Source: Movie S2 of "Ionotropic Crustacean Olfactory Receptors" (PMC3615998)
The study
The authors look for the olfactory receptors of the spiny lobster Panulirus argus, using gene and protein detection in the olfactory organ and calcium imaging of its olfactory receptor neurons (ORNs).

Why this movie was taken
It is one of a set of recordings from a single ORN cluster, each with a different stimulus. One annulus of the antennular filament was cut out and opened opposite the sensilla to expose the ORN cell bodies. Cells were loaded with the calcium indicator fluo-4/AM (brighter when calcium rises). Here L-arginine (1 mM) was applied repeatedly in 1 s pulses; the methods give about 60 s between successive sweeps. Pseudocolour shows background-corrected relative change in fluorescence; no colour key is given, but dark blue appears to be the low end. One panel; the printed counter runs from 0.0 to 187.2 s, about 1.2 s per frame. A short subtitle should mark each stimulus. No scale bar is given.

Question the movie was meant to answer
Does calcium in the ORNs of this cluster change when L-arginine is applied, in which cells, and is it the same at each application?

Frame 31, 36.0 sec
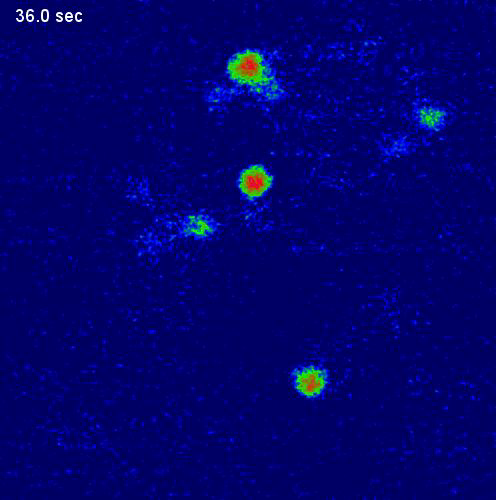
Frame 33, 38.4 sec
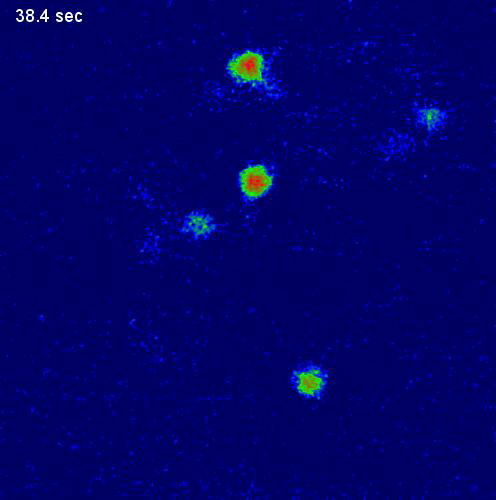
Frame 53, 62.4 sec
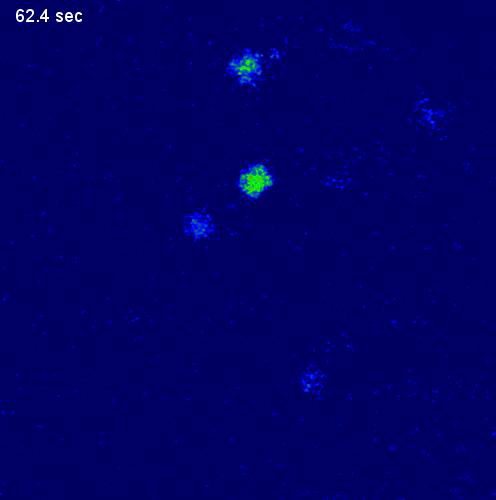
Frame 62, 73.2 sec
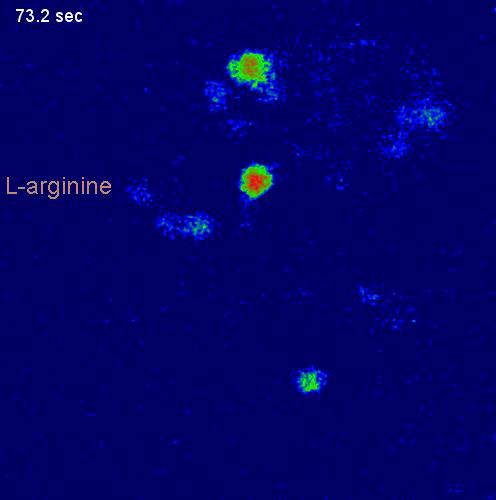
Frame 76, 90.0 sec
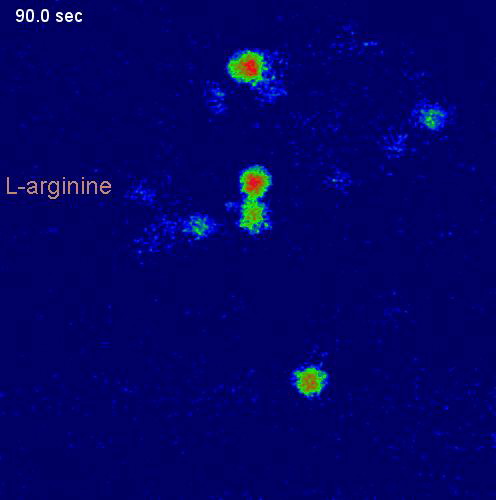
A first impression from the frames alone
A weak cell appears to respond late, roughly 14-20 s after each of three arginine responses. Seen: the patch is not evident early in the first response, is present by 26.4 s and lasts for tens of seconds. It is absent at 73-79 s but back by about 90-100 s, absent at 132-138 s and faintly back by about 149-156 s. The location repeats, and the patch is strongest when the neighbouring outer row cells are already fading. The notes mention it once as a possible late responder; its recurrence at a similar delay is new. Inference: it could be an ORN with a slow threshold, a neuron excited secondarily, an auxiliary or glial cell reacting to extracellular potassium or transmitter, or a deeper out-of-focus cell with poor odour access.

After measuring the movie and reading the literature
A lobster smell cell brightens late to arginine
One faint spot the size of a nerve cell in a lobster smell organ starts to brighten about 10-13 seconds after its neighbours at each of three arginine puffs, although the same spot brightened without delay to a food extract; whether it was first suppressed is not settled.

Each arginine pulse makes about a dozen somata in this cluster brighten within one to four seconds. One dim soma-sized patch beyond the left-hand row behaves differently, as the first reader said. At 3 of 3 pulses it stays at the display floor while its neighbours peak, starts to brighten 9.6, 12.0 and 13.2 s after them, and glows for tens of seconds, more weakly each time. No circular time shift gives as large a late-minus-early difference, although the margin is small. Six of six spots at similar distances from the row somata show no late rise, and the somata do not drift. The observation is confirmed, with a slightly shorter delay than reported, in one patch of one preparation.

The sister movies narrow the interpretation. The same spot lights up within a frame of other cells at the single food-extract (TET) pulse and falls back within a few frames. It rises promptly but weakly at 2 of 3 acetylcholine pulses, over ongoing flicker, and does nothing with aspartate. Odour therefore reaches it without delay, which rules out poor access and makes a glial cell or an always-slow cell less likely. It looks like an ORN, though nothing labels it as one.

Why arginine acts late is not settled. Before pulses 2 and 3 the patch still flickered. It then sat at the floor for seven to eight frames and returned well above its earlier level. This suggests suppression followed by rebound. A check made against this reading weakened it. Extending the previous decay as an exponential predicts visible glow in that window, but extending it as a straight line predicts none, and a six-frame floor run also occurs late in the movie with no pulse. Pulse 1 cannot be tested. A second site, strongly driven by TET, went dark for ten frames after pulse 2, but not clearly after pulse 3, and did not overshoot. Suppression with rebound is my slight preference (about 0.4) over simple late excitation (about 0.35).

The imaging passages I read in the source paper do not mention late or suppressed responses, and its cell map seems to have no cell here. Its heat map does contain dark dips at arginine in other rows. The same group had shown that lobster ORNs excited by TET can be inhibited by histamine, with calcium reporting both. What remains new is only the 10-13 s arginine-locked rise in a spot that is prompt to TET. Raw unclipped fluorescence, or a cell-attached recording during arginine, would decide the cause.

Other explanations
1. Slow or late direct excitation by arginine, with the floor run merely the end of the previous response. Probability about 0.35. For: linear decay predicts it; amplitude falls with repetition as in other cells. Against: the spot can respond fast to TET; exponential decay predicts visible residual glow.
2. The preferred suppression-then-rebound, above (0.4).
3. Secondary excitation by neighbours (potassium, transmitter), about 0.1. For: the rise starts as the outer and middle row cells fade. Against: the inner row soma responds to aspartate and TET without a late patch rise; published pair analysis found few ORN interactions, although potassium crosstalk was not excluded.
4. Two overlapping objects at different depths, one prompt and one late, about 0.08. The arginine footprint is more elongated than the ACh spot.
5. Glial/auxiliary cell, about 0.05: disfavoured by the prompt TET response; no label available.
6. Deep cell with poor odour access, spillover, drift or codec artefact, together about 0.02.

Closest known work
Nearest: PMC3325939 (opened), same group and preparation. Lobster ORNs are tonic, phaso-tonic, inhibitory or bursting; calcium decreases report inhibition; one ORN can be excited by TET and inhibited by histamine. Same: odour-specific response polarity in a TET-excited cell, if the dip here is real. Left as new: a calcium rise that starts 10-13 s after an arginine pulse in a spot that is prompt to TET; not described in the passages read.
PMC12991211 (opened by keyword): juvenile lobster ORN calcium imaging; no match for inhibition, delay or rebound.
PMC5676773 (opened by keyword): Drosophila odour-evoked ORN inhibition; no match for rebound.
Not opened, search abstracts only: PMC4771931 (cockroach ON and OFF ORNs) and PMC7224200 (bursting ORNs).

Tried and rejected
Rejected: spillover (6 of 6 equidistant spots negative), drift, repeated frames, subtitle overlay (ends near (112,200)), general darkening at the pulse (random dark controls did not fall; but those controls have little glow to lose). Tried and not rejected: decay of the previous response as the cause of the dip (linear fit predicts it, exponential does not). A 529-disk grid gave only this patch plus the later peaks of promptly responding somata. A late-growing elongated zone in the TET movie near (402,330) was seen and not pursued.

